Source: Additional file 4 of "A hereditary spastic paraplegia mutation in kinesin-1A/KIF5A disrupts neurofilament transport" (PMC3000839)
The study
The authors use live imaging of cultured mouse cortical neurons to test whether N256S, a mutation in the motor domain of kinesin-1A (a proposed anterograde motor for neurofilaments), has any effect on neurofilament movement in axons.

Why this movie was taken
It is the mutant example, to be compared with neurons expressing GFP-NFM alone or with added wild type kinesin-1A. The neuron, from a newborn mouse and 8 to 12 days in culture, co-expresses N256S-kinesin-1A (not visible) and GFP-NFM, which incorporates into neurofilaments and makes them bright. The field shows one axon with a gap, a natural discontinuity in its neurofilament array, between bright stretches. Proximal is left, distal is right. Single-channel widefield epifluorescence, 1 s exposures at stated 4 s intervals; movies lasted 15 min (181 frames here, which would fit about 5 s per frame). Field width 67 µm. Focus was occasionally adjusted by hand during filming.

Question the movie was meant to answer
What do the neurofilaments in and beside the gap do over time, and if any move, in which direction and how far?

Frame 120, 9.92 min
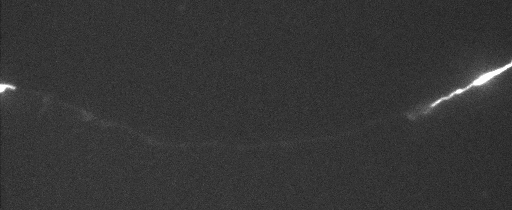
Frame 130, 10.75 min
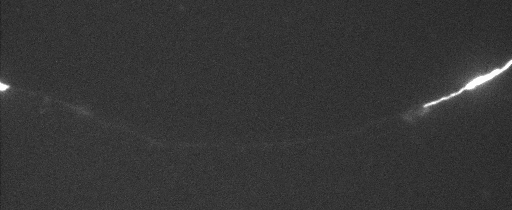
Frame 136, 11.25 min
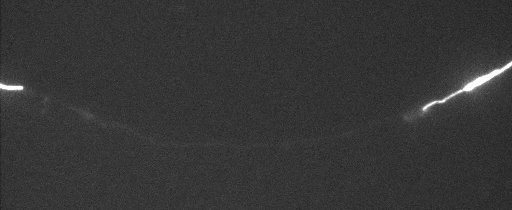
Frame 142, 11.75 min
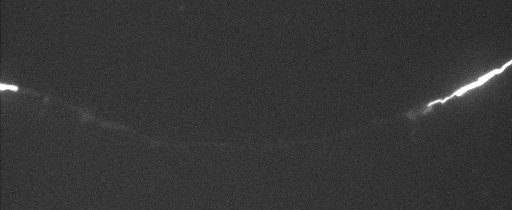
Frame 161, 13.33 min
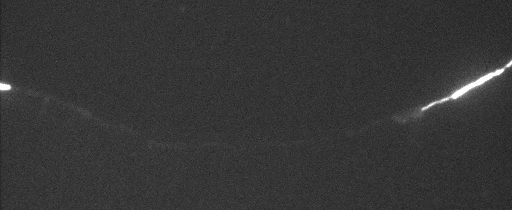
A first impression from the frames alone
The thick distal bulk turns from a short spindle into a slim rod about 8 µm long while the leading tip is already stalled. Seen: from about 10.25 to 12.83 min the bulk's leading edge moves roughly 3 µm retrogradely. After 10.67 min the tip hardly gains ground, so the strand shortens and zigzags. The bulk slims at the same time and a neck appears at its far end. Inference: either the folded or bunched filaments are being drawn out lengthwise, or a discrete bundle is sliding retrogradely and bringing its trailing end into view. The second would be real transport of polymer with N256S-kinesin-1A present, slow and without release. The notes treat the pieces separately, but together they look like one event, in which the rear continues after the front is blocked.

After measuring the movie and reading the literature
A filament clump stretches more than it slides
In one nerve fibre, a short fat clump of neurofilaments at the edge of a gap became a longer, slimmer rod within about two minutes, its near end advancing about 3.3 µm while its visible far end moved half a micrometre or less.

The claim rests on one event in one axon. Tests that would settle it, unsaturated images, a wider field, resolved filaments and more mutant axons, are unavailable.

Neurofilaments travel intermittently in both directions along axons. The authors say of this N256S neuron only that the gap edges jiggle and nothing enters the gap. I asked what the thick material at the distal edge does late in the movie.

The change is seen. Between frames 124 and 147 a spindle becomes a slim rod. Its near edge moves 3.3 µm toward the cell body, its far edge at most 0.5 µm; length grows from about 4 to 7 µm and width falls. It advances in two slow steps. The tip moves with the first and stalls in the second, so the reader was right only for the second. Drift is below a pixel and the neighbouring strand keeps its width, though that is the only working focus control.

Stretching is favoured over sliding. A stretch from a fixed far end fits the blur halo with RMS 1.57, the best slide 2.03, and a slide by the observed 3.3 µm 3.38. A thinner rod emerges while a rear bulge persists. Several results count against pure unpacking: the centroid shifts about 1.35 µm proximally, a neck opens at the far end, the stretch fit wants 6.0 rather than 6.9 µm, a stricter width contour shortens, and the core sum rises, which clipping may explain. I therefore favour lengthening plus a small proximal shift. Folding, telescoping and the motor responsible are untested.

The event belongs to a series of edge movements: 8.9, 11.65, 9.3, 11.25, then 7.9 µm. It does not simply restore the initial rod, since the final one is slimmer and about 1 µm more proximal.

In Additional file 2, one filament in a neuron without the mutant extends from at least 13 to about 26 µm. Its visible intensity rises 20-28%, and part of it began outside the view, so it is a loose analogue. That is 1 of 4 comparison movies, and the others had no matched measurement. It suggests that drawing out does not require N256S; it cannot show whether N256S alters it.

Figures 2-6 do not show this event. The same laboratory reports that neurofilaments fold and unfurl as they move; its two primary papers could not be opened. What is left is one example in a thick stack, whose movement may fall below the paper's 6.55 µm threshold. The finding is largely ordinary.

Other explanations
1. Mainly rigid retrograde sliding of a discrete bundle: ~15%. For: leading edge advances, neck appears, centroid shifts ~1.35 µm. Against: the two edges differ by ~3 µm, length grows, 13-14.5 µm stays 6-7 px wide, 3.3 µm slide fits poorly. A small shift combined with stretching is allowed by the data and is part of the main explanation.
2. Filaments sliding past each other without folding: not separable, included in the main explanation.
3. Polymer entering from beyond the frame: ~10%. For: core sum rises. Against: clipping makes that rise expected as the stack spreads, halo total does not rise, the distal end thins. The far side is out of view, so it is not excluded.
4. Refocusing or display clipping: ~4%. For: focus was adjusted by hand, core clipped, halo total drifts. Against: strand width stays 3-4 px and the edge moves over many frames. Only one structure served as a focus control.
5. Axon or stage movement: ~1%; drift <1 px.

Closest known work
Nearest opened: PMC9410771 (passages), Boyer et al. 2022: neurofilaments often fold back on themselves, tend to unfurl to full extension when they move, and sometimes shuttle as if in a tug-of-war, citing Taylor 2012 and Fenn 2018b. Same: compact-to-extended change with shuttling. Left as new: one example in a thick multi-filament-looking stack at a gap edge, in an N256S neuron, without release.
PMC3415975 and PMC6019213 (the two cited folding papers): tried, not in the open collection; known only by title. They may already show this, stacks included.
PMC10035772 (passages): mobility and weak interaction; no such event in those passages.
PMC5829495 (not opened, abstract opening only): bundled neurofilaments in NB2a/d1 neurites.

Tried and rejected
Withdrawn after rechecking: my first statement that the late change largely restores the initial shape (a check shows a slimmer rod ~1 µm more proximal), and that the opposite change occurs only once (the edge withdraws at ~1.8-3 min and again between frames 66 and 76). Core intensity as mass: clipped. Width-7 contour: falls apart once the rod is slim. Speck registration: too faint. Left end as focus control: uninformative. Strand buckling: about 3%. Further literature searches found nothing closer.

